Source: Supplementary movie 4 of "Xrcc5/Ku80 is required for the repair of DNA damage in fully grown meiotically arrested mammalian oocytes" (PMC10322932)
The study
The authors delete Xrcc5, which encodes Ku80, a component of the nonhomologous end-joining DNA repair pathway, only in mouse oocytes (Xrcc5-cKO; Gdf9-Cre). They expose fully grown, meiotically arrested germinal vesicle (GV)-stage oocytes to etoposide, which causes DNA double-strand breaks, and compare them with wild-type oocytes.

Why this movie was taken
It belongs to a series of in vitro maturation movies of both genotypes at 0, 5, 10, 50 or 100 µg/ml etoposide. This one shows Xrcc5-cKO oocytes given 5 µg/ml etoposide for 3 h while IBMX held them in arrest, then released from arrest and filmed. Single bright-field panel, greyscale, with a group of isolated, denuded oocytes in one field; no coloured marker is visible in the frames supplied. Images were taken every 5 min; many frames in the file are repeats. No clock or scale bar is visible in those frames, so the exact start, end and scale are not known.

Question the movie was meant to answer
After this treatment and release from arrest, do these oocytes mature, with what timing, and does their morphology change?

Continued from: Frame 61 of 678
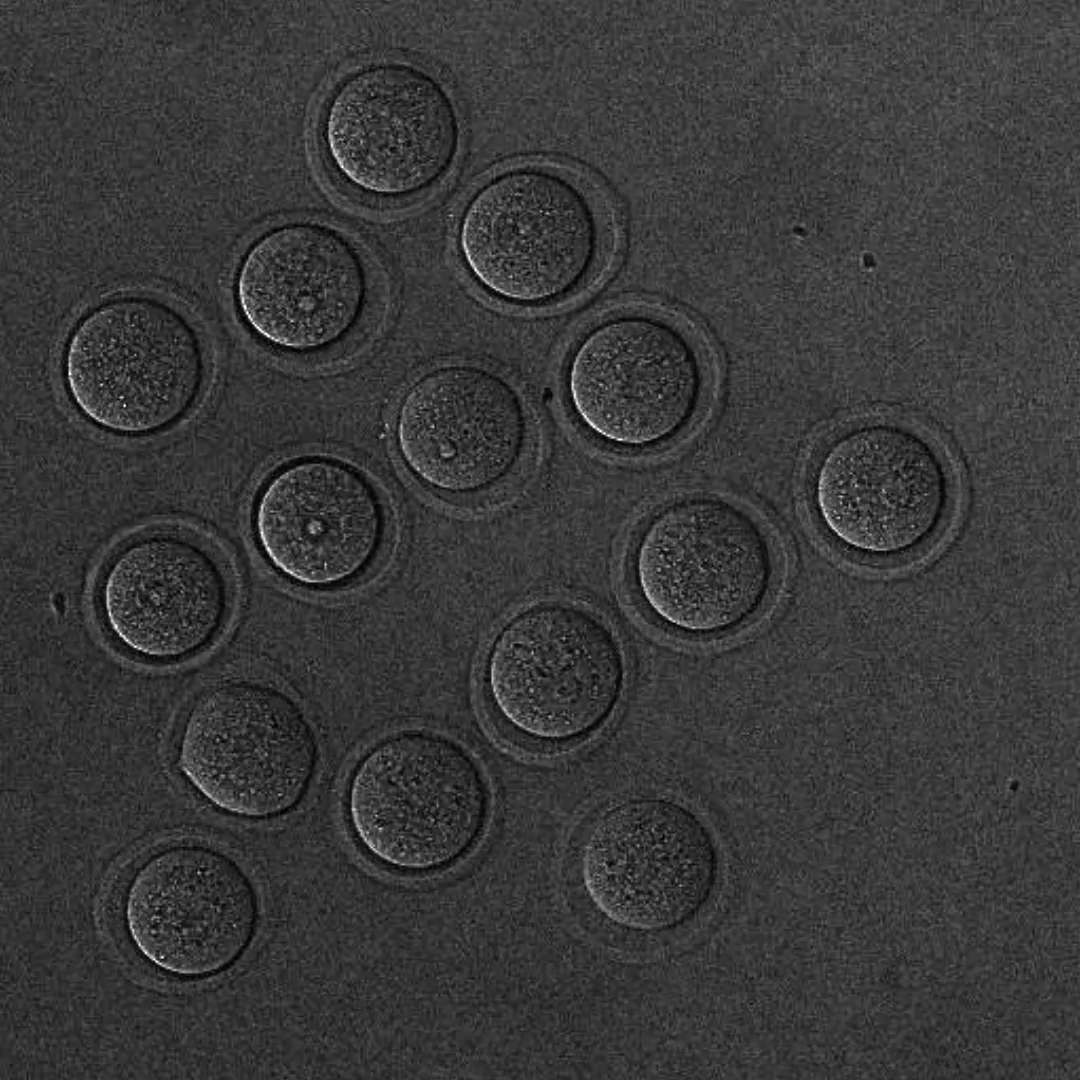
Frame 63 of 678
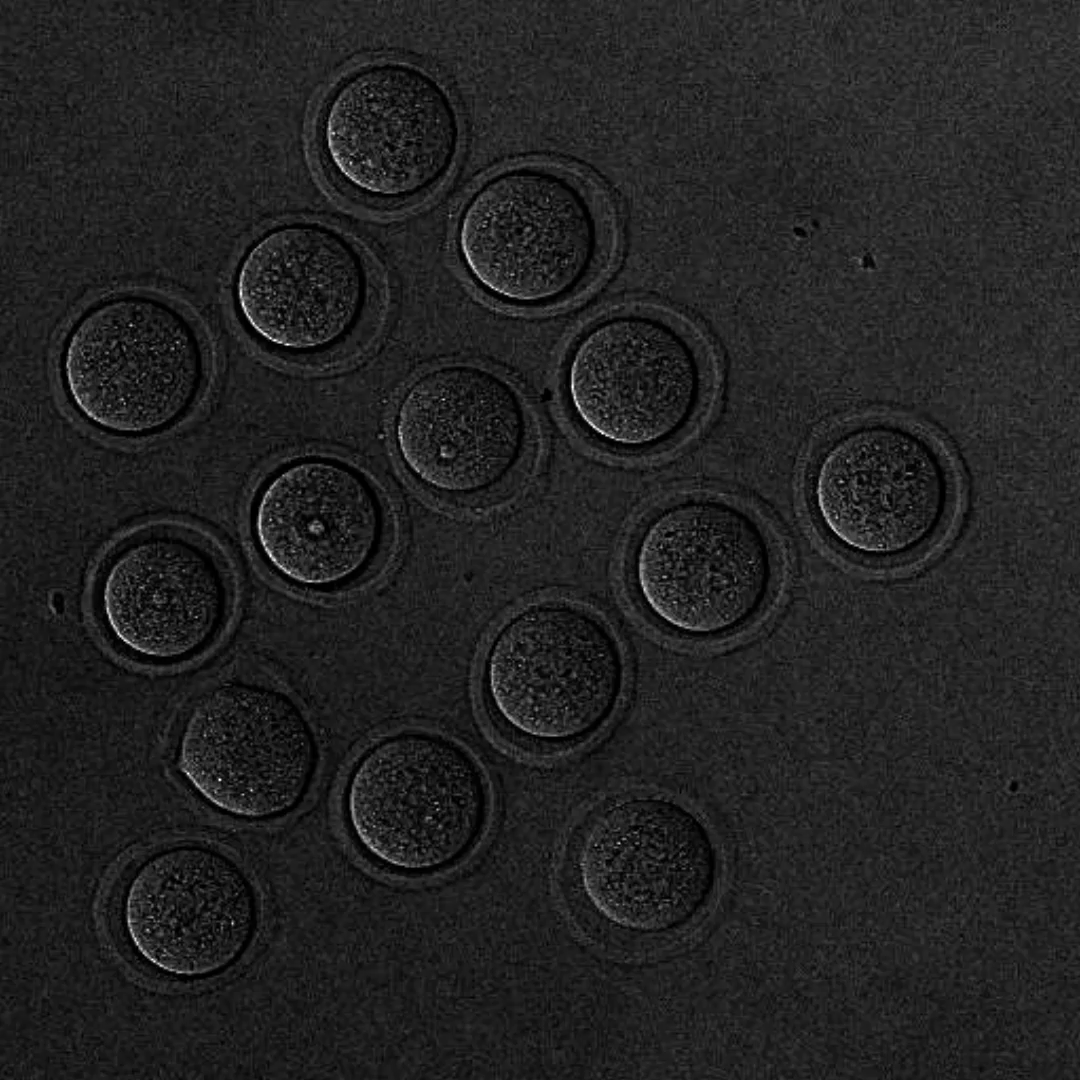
Another oocyte has probably broken down its germinal vesicle: the central cell's upper-left neighbour, one of the four holdouts, had a distinct nucleolus and now shows only uniform granular cytoplasm. The image is darker overall, but the nucleoli of the central cell and its lower-left neighbour remain clear and the cell's own outline is still sharp, so neither dimming nor a general focus shift explains the loss. Its nucleus could still have drifted out of focus on its own, so later images must confirm it.

The loss happened between two successive images, about 5 minutes unless imaging paused when the illumination changed, fitting the abrupt CDK1 switch proposed earlier. This cell was therefore probably late rather than stably checkpoint-arrested, although whether damage slowed it needs the wild-type comparison.

Three oocytes still hold a nucleolus: those two and, more faintly, the cell just above the flattened oocyte. The topmost cell's lower-right neighbour keeps at most a trace, and the lower-middle cell remains ambiguous. No polar body or new shape change is visible.

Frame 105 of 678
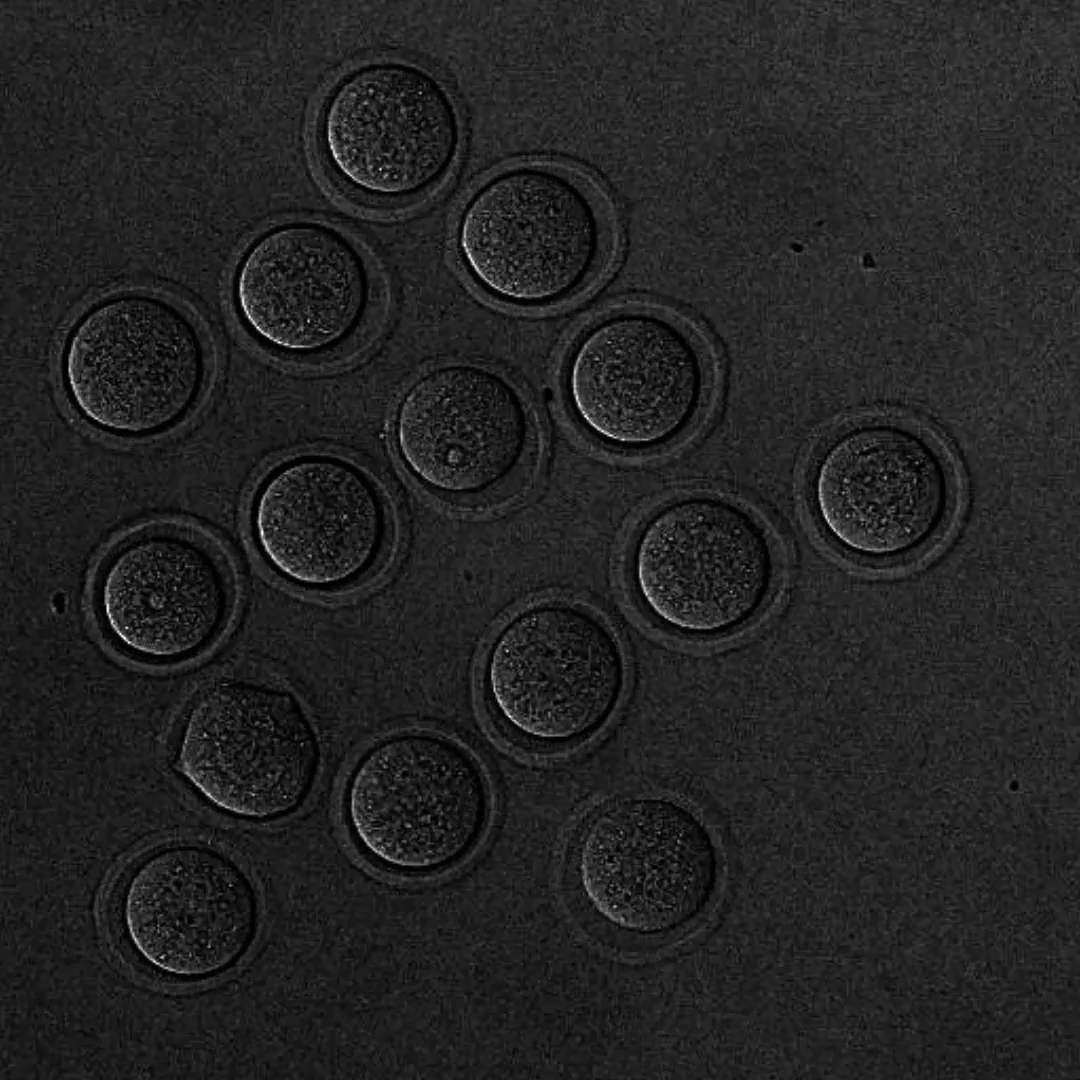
Another late oocyte has probably resumed meiosis. The central cell's lower-left neighbour keeps a crisp nucleolus at first, which shifts slightly off-centre, then loses it between two successive images, about 100 minutes into the movie, and stays uniformly granular. The central cell's upper-left neighbour also stays blank, supporting the breakdown called last time. The topmost cell's lower-right neighbour no longer shows its trace, and the lower-middle cell has no distinct nucleolus, so both have probably broken down too.

Only the central oocyte and the cell just above the flattened one clearly retain a nucleolus. In the central cell it remains off-centre; in other studies eccentric nuclei are linked to poorer maturation, so this cell may be less competent rather than damage-arrested. The other holdout's nucleus is central, so that explanation does not cover it.

In the central cell's upper-right neighbour, granules begin to line up in a faint ring within about 40 minutes of its breakdown, an early hint of organelle sorting. The flattened oocyte now looks more angular along its upper edge, perhaps through cortical tension or contact with the zona, though a turn of the cell could do the same. No polar body is visible. About 50 minutes passed, far too early to expect one.

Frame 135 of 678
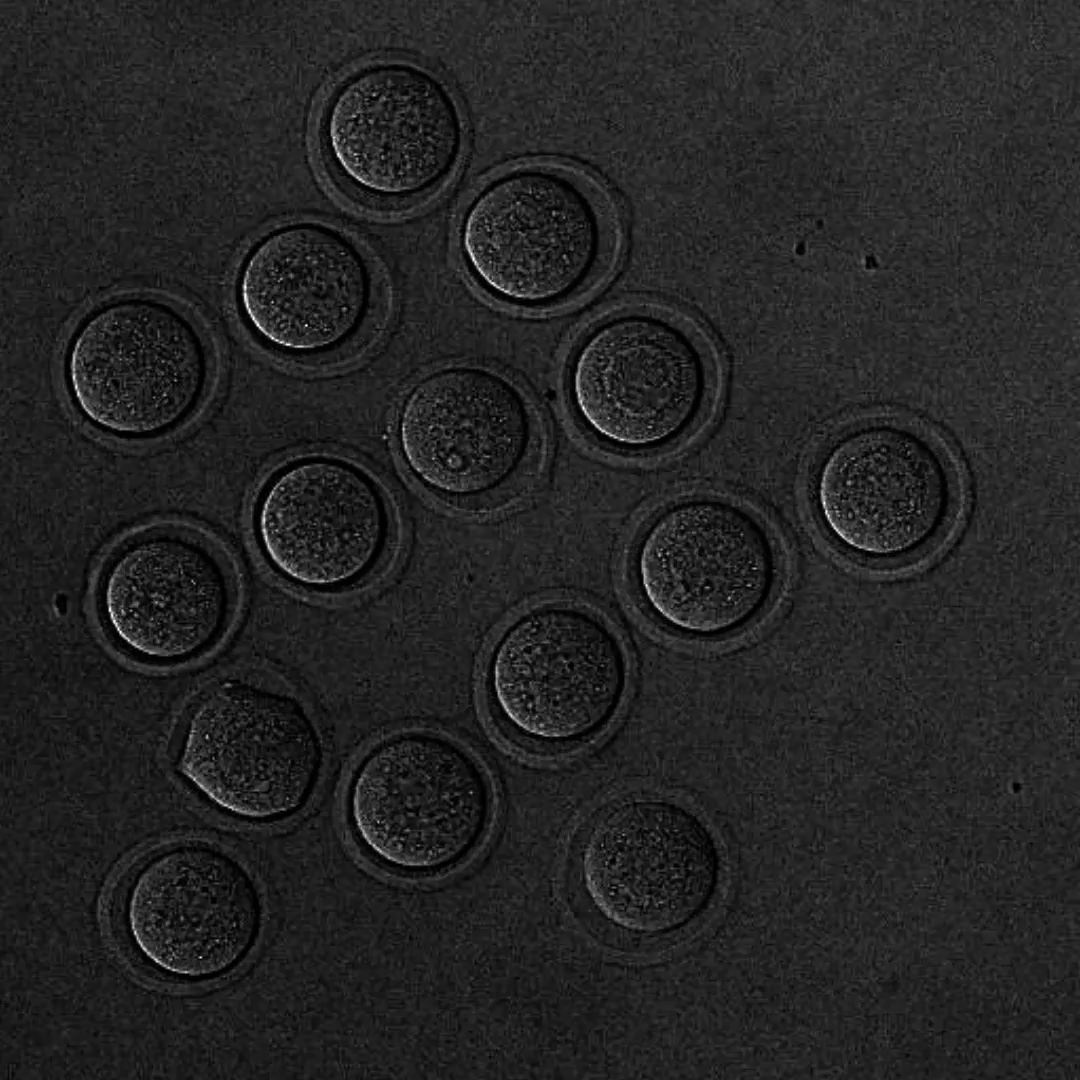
The resumed oocytes are still in the long stretch of meiosis I between envelope breakdown and polar body extrusion: none regains a nucleolus, and no polar body is visible. The central oocyte clearly stays in prophase I, its eccentric nucleolus present throughout. In the cell just above the flattened oocyte, the nucleolus fades unevenly and ends as an indistinct patch, so it may be starting breakdown, but it brightened briefly on the way and needs confirming.

The central cell's upper-right neighbour, which broke down earlier, now shows its granules in a plainer ring about halfway to the cortex, and the topmost cell's lower-right neighbour hints at one. Mitochondria encircle the forming spindle in other mouse oocytes (PMC6959240), so this could reflect such sorting, though a focus-dependent pattern could look similar.

The flattened oocyte keeps its pointed corner with a slightly smoother upper edge, so its deformation is not clearly progressing. About 35 minutes passed, so the missing polar bodies say nothing about delay.

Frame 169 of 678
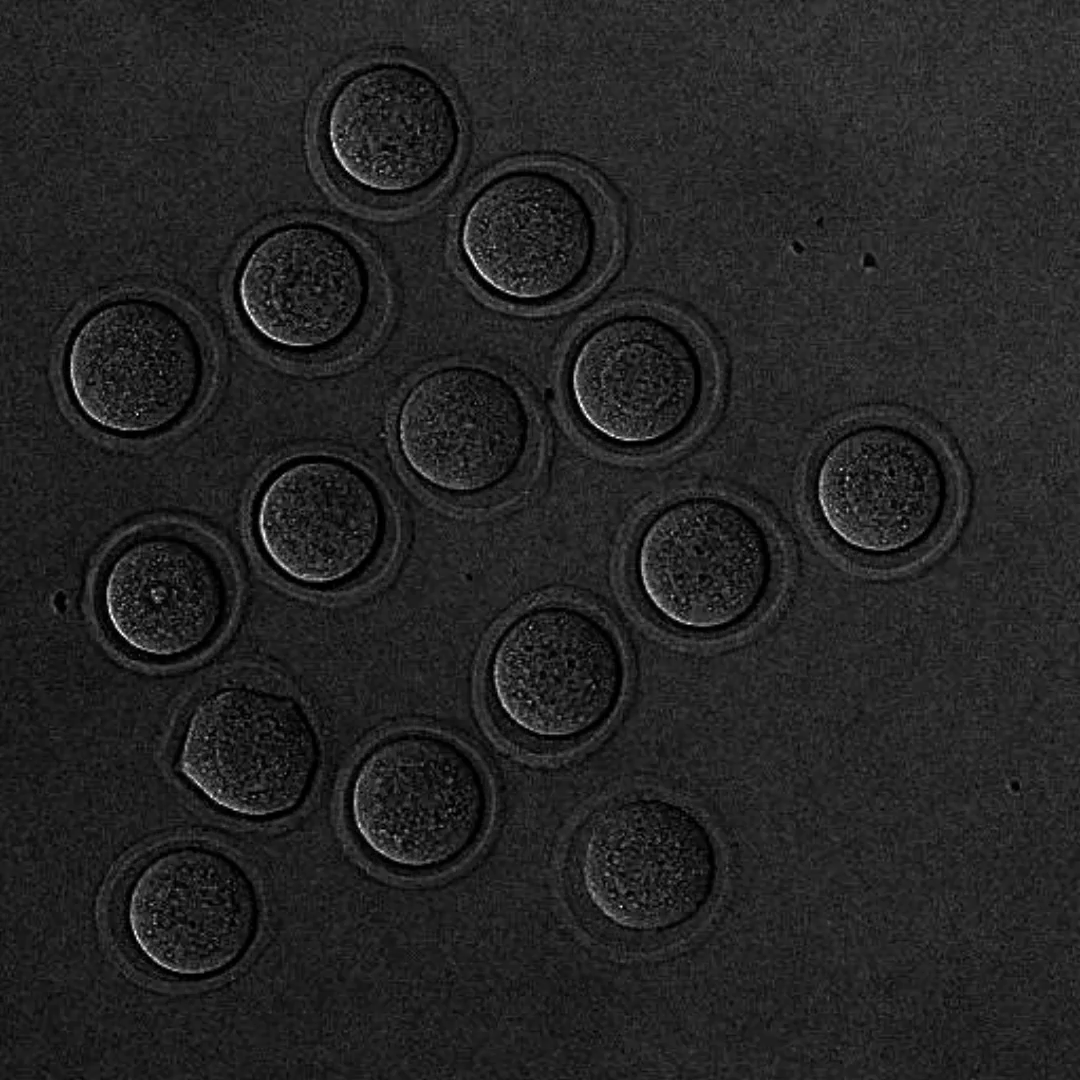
The central oocyte has now probably left prophase I. Its off-centre nucleolus persists early in the interval, disappears between two successive images, nearly 3 hours into the movie, and does not return, while the cell outline stays visible. An eccentric nucleus therefore delayed this cell at most and did not keep it arrested.

The cell just above the flattened oocyte shows a distinct central nucleolus again, so I withdraw the suggestion that it was starting breakdown; its fading was probably a focus change. It is now the only clear holdout among fifteen, so this etoposide dose without Ku80 does not impose a firm arrest at meiotic entry. Similar single late or arrested cells occur in the wild-type movie at this dose, where one oocyte also keeps its nucleolus.

The central cell's upper-right neighbour keeps its granular ring throughout, which favours real organelle sorting, perhaps around a forming spindle, over a passing focus pattern. No polar body has appeared, and the flattened oocyte keeps its angular shape, so resumed cells probably remain in meiosis I.

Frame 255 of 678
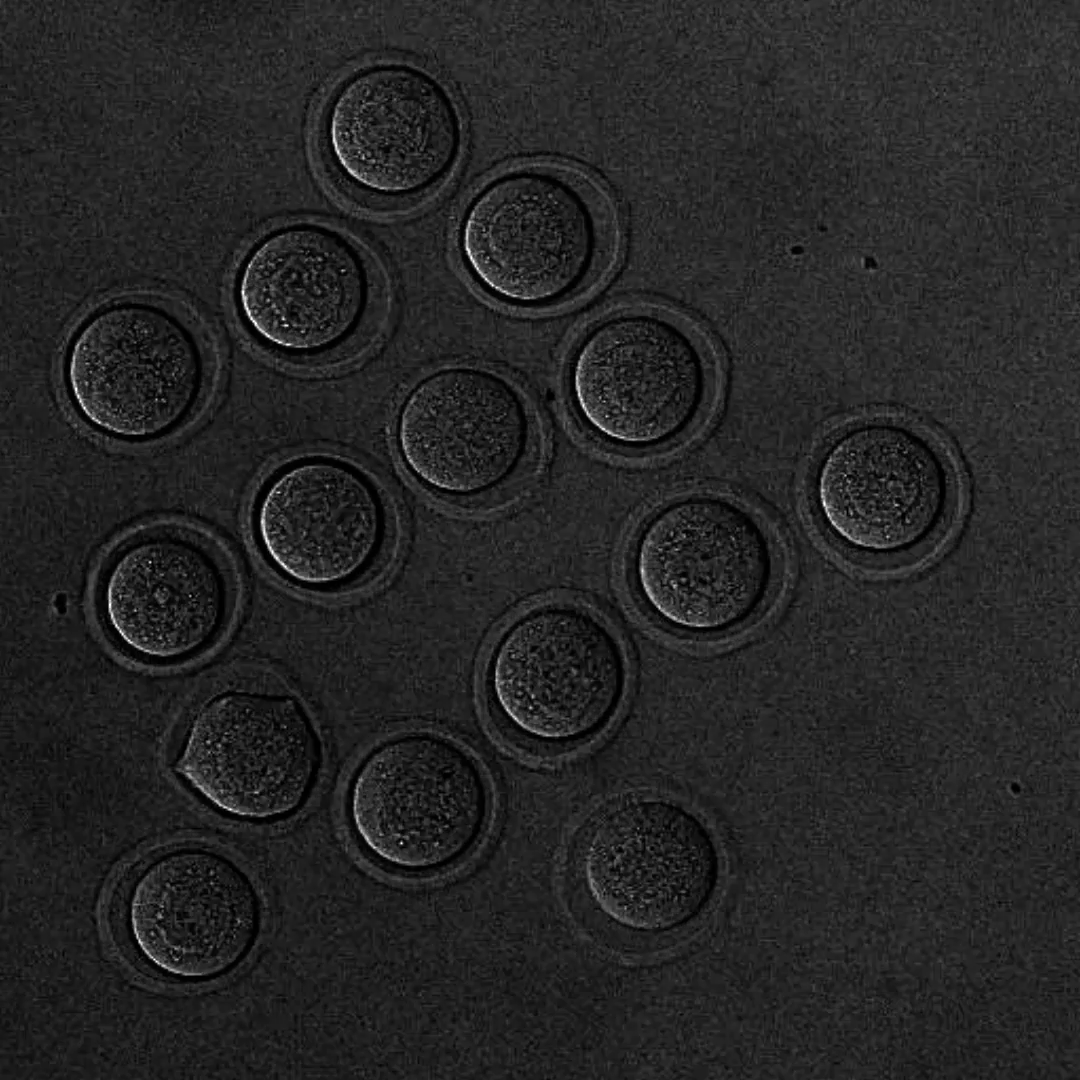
The resumed oocytes appear to be reorganising their cytoplasm during meiosis I, and none has divided yet. Coarse granules now form a central patch or partial ring in several cells, including the topmost oocyte, its two nearest neighbours and the bottom-row cell beside the flattened oocyte. Since the pattern is no longer confined to the central cell's upper-right neighbour, organelle sorting around forming spindles is more likely, although spindles are not resolved and focus still affects the texture. Untreated oocytes of both genotypes form similar rings, so this is ordinary meiosis I behaviour rather than a sign of damage.

The central oocyte stays without a nucleolus, supporting its breakdown. The cell just above the flattened oocyte keeps its central nucleolus throughout, so it is probably stably arrested, whether from damage or poor competence.

The flattened oocyte has drawn out its two corners and its upper edge now dips between them. Its deformation is therefore progressing slowly, probably through cortical tension with the corners held at the zona. About 100 minutes passed, and the movie is only 5 hours old, so polar bodies are not yet due.

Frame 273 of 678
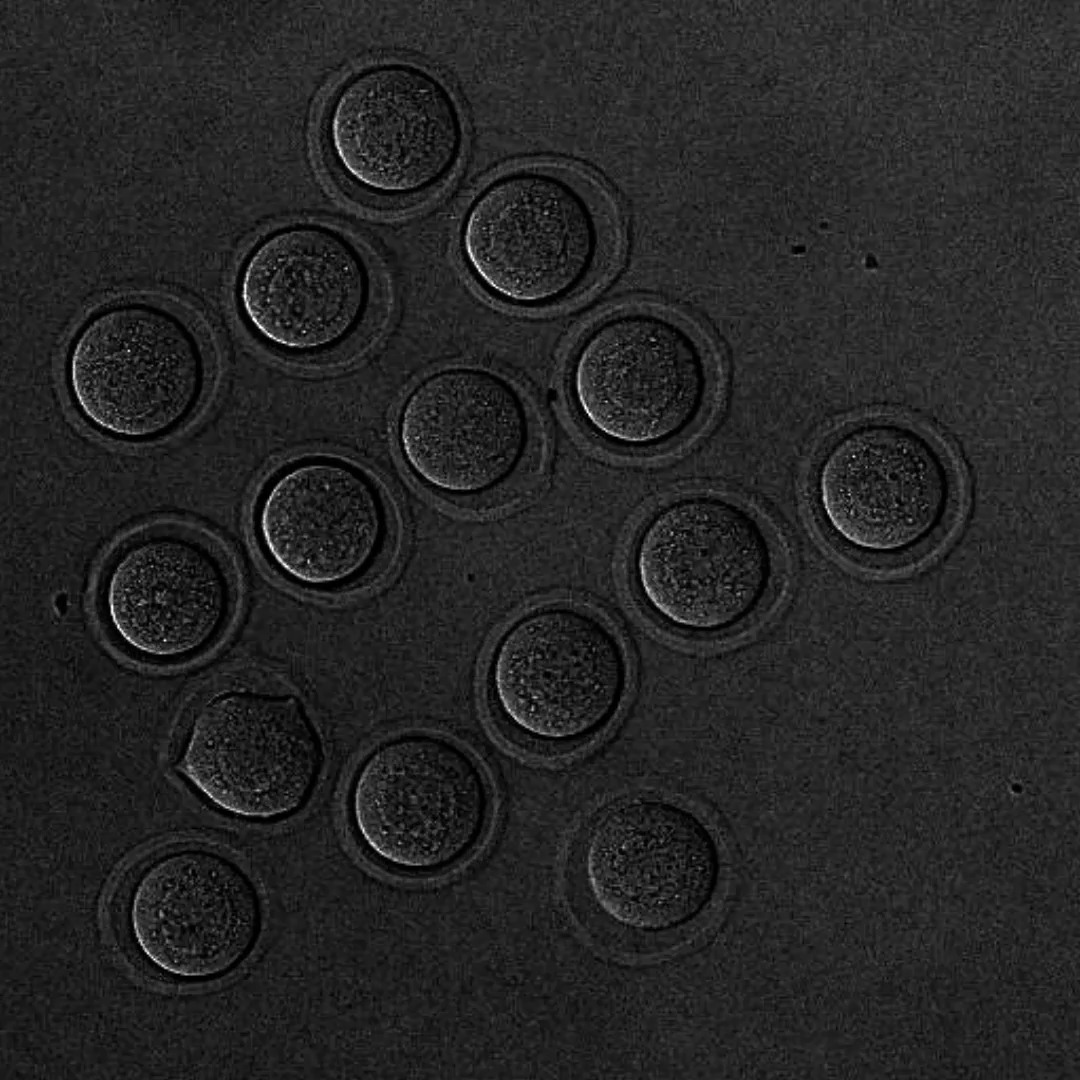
The resumed oocytes stay in meiosis I over this short interval, about 20 minutes: none shows a polar body, and their outlines hold. Their coarse granules remain loosely sorted in several cells. A central patch becomes plainer in the cell beside the flattened oocyte, while the ring in its bottom-row neighbour softens. Organelles are probably still moving around central spindles, but changes this small could also come from focus.

The one holdout, just above the flattened oocyte, keeps its central nucleolus through nearly all of the interval. In the last image it shrinks to a less distinct spot among the granules. This could be late envelope breakdown, but this same nucleolus faded and returned before, so I would still count the cell as arrested in prophase I.

The flattened oocyte keeps both drawn-out corners and the dipped edge between them without visible progress. Its slow deformation has paused or is too slow to detect here, so it does not look like a cell starting to divide or collapse.

